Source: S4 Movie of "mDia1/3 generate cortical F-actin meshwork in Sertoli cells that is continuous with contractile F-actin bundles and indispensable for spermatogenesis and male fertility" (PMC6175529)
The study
The authors use knockout mice, superresolution microscopy and single-molecule imaging to ask what mDia1 and mDia3, proteins that can nucleate and polymerise actin, do in Sertoli cells, the somatic support cells of the seminiferous tubule.

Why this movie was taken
To follow individual mDia3 molecules in a living cell. A primary cultured Sertoli cell from a wild-type mouse was transfected with EGFP-mDia3; cells with low expression were chosen so that single molecules could be seen as speckles. The only marker is EGFP, which reports mDia3; actin is not labelled. Single greyscale panel, TIRF microscopy, 100x objective, an area near the cell periphery illuminated. Whether the grey scale is inverted is not stated. One image every 200 ms; the printed clock reads 00:04 at the end, apparently minutes:seconds. The file opens with a title card. No scale bar is visible in the frames supplied.

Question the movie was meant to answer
How do single EGFP-mDia3 molecules behave over time at the cell cortex?

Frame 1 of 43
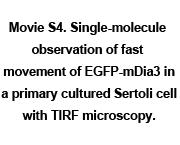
The Sertoli cell keeps a dense cortical actin network and, in the seminiferous tubule, actin bundles at its junctions with neighbouring Sertoli cells and germ cells. mDia3 is one of the formins that can build such filaments. From work on related formins, mDia proteins are held autoinhibited until Rho-family GTPases open them; the FH2 dimer then nucleates a filament and stays on its growing barbed end, while FH1 feeds in profilin-actin. A formin riding an end that elongates by hundreds of subunits per second, roughly 2.7 nm each, should travel in a fairly straight line at around a micrometre per second or more. An inactive molecule should instead diffuse too fast to form a sharp speckle, and one tethered to membrane or cortex should stay put.

The experiment probes which of these behaviours mDia3 shows near the ventral membrane. Actin is unlabelled, so filament growth can only be inferred from directed motion, and a vanishing speckle could mean unbinding, leaving the TIRF field or EGFP bleaching.

No cell is visible yet: this frame is a title card announcing "fast movement" of EGFP-mDia3. That is the authors' description, still to be checked against the speckles, so the state of the cortex is unknown.

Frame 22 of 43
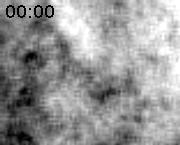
Some EGFP-mDia3 is probably held near the ventral membrane as this excerpt opens (clock 00:00), because a molecule must linger through most of an exposure to form a speckle. A few compact dark spots stand out from the mottled background. Dark means EGFP: in the study's wider recording of the same cell, the cell is dark and the empty glass white. This clip enlarges a small part of that recording from about 8.8 s after it began, so the cortex is already at work. The uneven signal between spots could be freely diffusing, autoinhibited mDia3 blurred by its own speed, or autofluorescence and noise. The spots cluster on the side toward the cell interior; the pale side faces the cell margin, which lies just beyond, so the cell probably thins there.

A single time point cannot separate mDia3 riding a growing barbed end from mDia3 tethered to membrane or cortex. The strongest compact speckle, on the interior side, and the elongated central patch both lie where signal often appeared in the preceding seconds, which favours standing binding sites. At about 1 µm/s, an elongating formin would shift roughly 0.2 µm between images, a little under one speckle width, so successive frames should distinguish them.

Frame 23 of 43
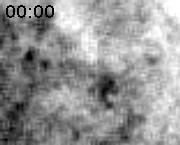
Over one 200 ms exposure, EGFP-mDia3 near the ventral membrane seems to behave in more than one way. One compact speckle in the signal-rich side of the field keeps its place to within its own width, so that mDia3 is probably held by membrane or cortex, or moving slowly. A second speckle has sharpened about two widths away, while the strong patch at the lower edge on that side has faded. Such changes fit mDia3 binding and release, but noise, bleaching or leaving the TIRF field could do the same.

The central patch has changed from a slanting streak to a taller, curved group with a separate spot at its lower end. A single molecule on one barbed end would not spread like this, so several mDia3 molecules probably lie there, some newly captured or shifted. Speckles this close cannot be matched with confidence, and one step cannot show directed travel; a run of steps along one line would.

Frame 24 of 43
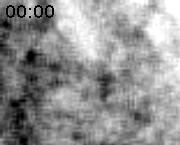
At least one EGFP-mDia3 speckle stays held at the ventral cortex while its neighbours turn over or move. The compact speckle on the signal-rich side has now kept its place through three successive images, which strengthens the case for tethering to membrane or cortex, or for a filament end that is barely growing. A fainter speckle near the lower edge also holds its position over this step.

The speckle beside the first is replaced by a weaker, broader one about one width further away. If this is the same mDia3 molecule, the step is roughly what a formin on a fast-growing barbed end would take, but release of one molecule and capture of another would look the same.

The central group has faded and lost its separate lower spot, while a diffuse patch between it and the pale side has resolved into two small spots. Exchange, bleaching or noise could each explain this, so directed travel remains unproven.

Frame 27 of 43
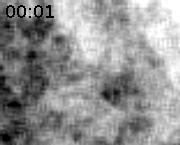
One EGFP-mDia3 molecule now probably travels along the ventral cortex, as a formin on a growing barbed end should. The speckle beside the held one, left ambiguous in the last note, sharpens and then appears further along in each image, keeping roughly one heading toward the central group. It covers two to three speckle widths in 0.6 s, so the speed is around 1 µm/s if a speckle is about 0.25 µm wide. Repeated release and capture would be unlikely to line up like this, although the speckle grows fainter and broader, perhaps blurred by its own motion, and the last link is uncertain.

The held mDia3 molecule keeps its place throughout despite varying brightness, so cell drift cannot explain its neighbour's run. The central group weakens into a slanting streak, then shows two strong spots, which suggests exchange among several molecules. The small spots near the pale side vanish within one image, so they may have been noise.

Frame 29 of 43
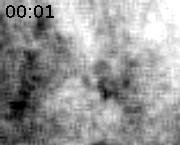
The mDia3 molecule that set off toward the central group probably keeps travelling, which strengthens the case for a formin riding a growing barbed end. Its speckle, faint and elongated at first, lies further along nearly the same heading in each of the next two images, moving about three-quarters of a width per step. That is roughly 0.9–1 µm/s if a speckle is 0.25 µm wide, so there is no clear slowing from its first steps, although its blurred centre makes each step uncertain. It now lies just short of the central group, and its contrast is close to the background mottling.

The held mDia3 molecule fades markedly for one image, then signal returns there broader; noise or a replacement molecule could explain this. A stronger speckle on the same side persists, shifting by less than its width, while another near the lower edge vanishes.

The central pair fades to one weak spot, then reappears as an angular cluster with a separate spot beside it. That fits mDia3 exchange or movement, but these spots cannot be linked into tracks.

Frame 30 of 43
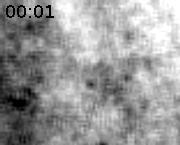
The mDia3 molecule heading toward the central group probably takes another step. The faint, elongated speckle just short of that group is replaced by a compact, much clearer one about half a width further along a similar heading. That is around 0.7 µm/s if a speckle is 0.25 µm wide, in line with the last steps and with a formin on an elongating barbed end. The sharper spot makes its position more certain, although a newly captured molecule at the same place could also produce it. The gain in contrast may mean that mDia3 sits closer to the membrane or blurs less, but noise could do this too.

The central cluster loses its strong spot and becomes a diffuse patch, whereas the separate mDia3 speckle beside it shifts by only about half a width. The strong signal near the edge of the signal-rich side persists, so some mDia3 there still seems held, while smaller patches nearby weaken through release, bleaching or noise.

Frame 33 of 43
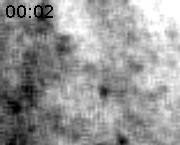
The mDia3 molecule travelling into the central group probably keeps going, so its run has now lasted long enough to make a formin on a growing barbed end the likeliest reading. Its speckle moves by less than half a width in each of the next two images, where it overlaps the diffuse central patch. It then stands out alone, compact and strong, about one width further along a similar heading. The net shift of nearly two widths in 0.6 s again gives roughly 0.7 µm/s if a speckle is 0.25 µm wide. The uneven steps may reflect overlap with neighbours rather than changes in filament growth, and a swap of molecules within the patch cannot be excluded.

On the signal-rich side, mDia3 stays concentrated near the same place, swelling for one image and then shrinking, perhaps as further molecules join briefly. New speckles appear near the pale margin and at the lower edge, probably fresh captures or arrivals; one image cannot show whether they travel.

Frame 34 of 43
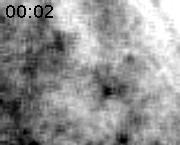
The travelling mDia3 molecule probably advances again, but only slightly, as if its filament grew little in this interval or its position were masked. Its compact, strong speckle in the central region moves about a third of a width further from the signal-rich side. Taken alone that is about 0.4 µm/s if a speckle is 0.25 µm wide; averaged with the long step before it, the pace is unchanged. The speckle now overlies the central site where mDia3 signal has appeared repeatedly, so other molecules there may add to its strength and hold its apparent centre back. A fainter patch just ahead of it may be another mDia3 molecule, and could make the track ambiguous.

The new speckle at the lower edge stays within its own width, so this mDia3 molecule is captured for at least two images. Near the pale margin, one speckle is replaced by another a little over one width away; movement and exchange are equally possible. On the signal-rich side, the strong mDia3 spot becomes weaker and more diffuse, through release, bleaching or noise.

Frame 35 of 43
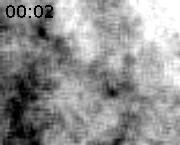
The travelling mDia3 molecule probably advances once more, as expected if its filament keeps elongating. Its compact speckle in the central region shifts just over half a width further from the signal-rich side, roughly 0.75 µm/s if a speckle is 0.25 µm wide and back near its average pace. The fainter patch ahead stays separate and shifts a similar distance on a slightly different heading, so the feared mix-up has not happened; whether it is a second moving mDia3 molecule is unclear from one blurred step.

The speckle near the pale margin now keeps its place, so that mDia3 is probably held, at least briefly. The speckle at the lower edge, steady until now, smears towards the edge, through movement or exchange.

On the signal-rich side, a strong compact speckle appears about two widths from the weakened mDia3 spot, more likely a new capture than a jump. Signal also deepens over a broad patch, too wide for one molecule; several arrivals, mDia3 just above the membrane or background fluctuation could explain it.

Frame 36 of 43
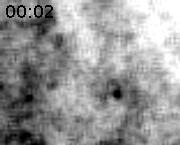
The travelling mDia3 molecule probably takes another step, still best explained by a formin on an elongating barbed end. Its speckle, now rounder and stronger, lies just over half a width further from the signal-rich side on much the same heading, again roughly 0.75 µm/s if a speckle is 0.25 µm wide. It has come clear of the central site, which is nearly empty in this image, so its identity is now more secure. The fainter patch ahead dissolves into diffuse signal, so it gives no support for a second moving molecule.

Elsewhere mDia3 turns over faster. The strong speckle that appeared on the signal-rich side in the last image has already faded to a weak remnant in place, which fits brief capture and release, although bleaching or noise could do the same. The speckle near the pale margin also dims almost to background; one faint image cannot tell release from noise. The broad deepened patch breaks up, leaving one compact spot among weaker ones; much of its signal was therefore probably transient molecules or background rather than stably held mDia3.

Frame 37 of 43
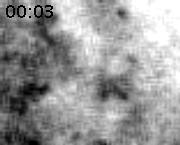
The travelling mDia3 molecule probably takes another step. The strong round speckle is replaced by a fainter, slanting streak whose far end lies about two-thirds of a width further from the signal-rich side, near the earlier heading. That is about 0.9 µm/s if a speckle is 0.25 µm wide, with the streak perhaps blurred by motion of a formin on a growing barbed end. Signal has also returned more than two widths behind it, at the central site where mDia3 has appeared repeatedly. A fresh capture there explains this more simply than a swap with the traveller, though the two signals join into one shape.

On the signal-rich side, the compact spot gives way to a strong elongated patch two to three widths long, with another broad patch beyond it. One molecule at the tracked speed would not smear that far in 200 ms, so several mDia3 molecules have probably gathered there, though background may add to the signal. A distinct speckle appears near the pale margin, probably a fresh capture. A fainter one nearer the centre lies where a speckle dimmed one image earlier, so the same mDia3 may have stayed, or that site has caught another molecule.

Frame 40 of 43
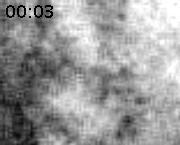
The travelling mDia3 molecule has probably kept going, as a formin on an elongating barbed end should. The track almost breaks when its streak gives way to a faint, diffuse patch for one image. A compact speckle then reappears ahead and shifts about half a width further in the current image. The net advance is nearly two widths in 0.6 s, about 0.8 µm/s on the assumed speckle width. The patch behind it stayed at the central site and weakened, so it was probably other, held mDia3, although a swap during the faint image remains possible. If it is one molecule, the run has lasted about 3.4 s.

Elsewhere mDia3 comes and goes, partly at places it has used before. On the signal-rich side, a strong compact speckle returns for one image within a third of a width or so of the position of the molecule held in the first second, which suggests recapture at a standing site. Another compact speckle there also lasts one image, while the strong patch changes shape over two images and then disperses. A new cluster between the centre and the lower edge lasts two images without clear travel. Contrast drops in the current image, so bleaching or noise may account for some losses.

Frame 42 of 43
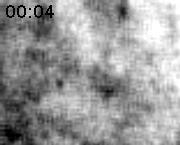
The travelling mDia3 molecule probably takes one more clear step and then begins to fade. Its compact speckle first shifts about three-quarters of a width. In the current image only a weak, broad patch remains, slightly further on. Both positions bear more toward the lower edge than the earlier heading, so the filament's path may bend here, though the last link is weak. They still fit a formin on an elongating barbed end, at about 0.8 µm/s averaged over the run on the assumed speckle width, and extend the possible run to 3.6–3.8 s. The fading could be motion blur, bleaching or departure from the TIRF field, so it does not show that mDia3 has left its filament.

The mDia3 cluster near the lower edge stays in place for one more image and then weakens, consistent with holding for about 0.6 s rather than travel. Strong speckles appear in the central region, on the signal-rich side and near the pale margin. The first and last lie where mDia3 speckles appeared earlier in the clip, so recapture at recurring sites is likelier than jumps. Signal persists at the edge of the signal-rich side, where some mDia3 probably remains held or is repeatedly replaced.

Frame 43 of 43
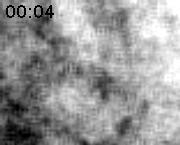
The travelling mDia3 molecule can no longer be followed securely. Only an elongated patch remains near its last position, with no advance, so the run probably ends after about 3.6 s through a stall, bleaching, release or departure from the TIRF field. In the wider recording of this cell, mDia3 signal also lingered here several seconds before this clip, so the patch may instead be a molecule held at an existing site. At about 0.8 µm/s on the assumed speckle width, the traveller would have covered about 3 µm, or roughly 1,100 actin subunits. Processive barbed-end elongation remains the best explanation, because cortical actin flow in other cells is usually far slower, but transport by a motor is not excluded without labelled actin.

Most other mDia3 turns over quickly. The compact speckle between the signal-rich side and the centre disappears after one image, and the one near the pale margin spreads into a faint patch. The central speckle becomes a taller group. Toward the lower edge, strong signal returns where the earlier cluster weakened, so mDia3 there is either still held or recaptured at the same place. Signal persists in the lower part of the signal-rich side, where mDia3 is held or repeatedly replaced.

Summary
In related formins, an opened FH2 dimer stays on a filament's barbed end while FH1 feeds it profilin-actin, so the formin travels as the filament grows. This clip (00:00 to about 4.2 s after the title card) enlarges a small area near the margin of a Sertoli cell, part of a longer recording, and shows EGFP-mDia3 behaving in several ways near the ventral membrane. From about 0.2 s, one speckle beside a held molecule leaves the signal-rich interior side. It keeps nearly one heading through the crowded central region (about 2.2 s), reaches its far side (3.0 s), bends slightly and fades around 4 s. If it is one molecule, it travels about 3 µm in 3.6 s, roughly 0.8 µm/s if a speckle is 0.25 µm wide. Other mDia3 speckles often last one to three images, probably through capture and release, bleaching or noise, but many appear at places that are held or refilled repeatedly. Actin growth is inferred, not seen.

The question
The movie answers largely for one molecule: one mDia3 speckle makes a fast, directed run, while others stay held or appear briefly. Frames 23–27 show it beginning while its neighbour stays put; the cell itself does not drift. Frames 33–37 show it best, with a compact speckle advancing about half a width per image, although frame 37 is smeared. The run can be followed in nearly every image from frame 23 to 41, and no equally fast straight path appears when the images are put in random order. Frames 38 and 42 are weak links, and frame 43 shows no advance. The main weakness is the central region, where other mDia3 lies on the path. Processive barbed-end elongation is the likeliest cause but is not proved without labelled actin. The wider recording of this cell shows several other straight runs at similar speeds in different directions, so this one is not unique, and a common flow is unlikely.

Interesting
1. mDia3 returns to a few fixed places. The speckle held in frames 22–29 occupies a site that was often filled in the preceding 8.8 s and is filled again in frame 39; the central region and the lower part of the signal-rich side behave likewise. These could be adhesions or GTPase-rich membrane sites that recapture mDia3. Confidence is fairly high that signal recurs, low on its cause. Co-imaging vinculin or a Rho-activity sensor, with HaloTag-mDia3 for longer tracking, would test it.

2. The run starts beside a held speckle and heads from the signal-rich interior toward the thinner margin. In the wider recording, some stationary speckles appear to set off on straight runs, so a held mDia3 may be one waiting to elongate. Confidence is low to moderate. Co-imaging a sparse actin label would show whether a filament grows from the site; latrunculin, or an FH2 mutant unable to elongate actin, should stop runs driven by polymerisation, and nocodazole would test microtubule transport.

3. The estimated speed, about 300 subunits per second, is below the roughly 2 µm/s reported for active mDia1 fragments in other cells. Purified mDia1 with profilin adds about 50 subunits per second per µM actin (PMC11117073), so a similar mDia3 would need some 6 µM available profilin-actin. Actin supply, load, or a property of full-length mDia3 could explain the difference. Confidence is low without a scale bar. Calibrated tracking of mDia1 and mDia3, full-length and active, in the same cell type would test it.

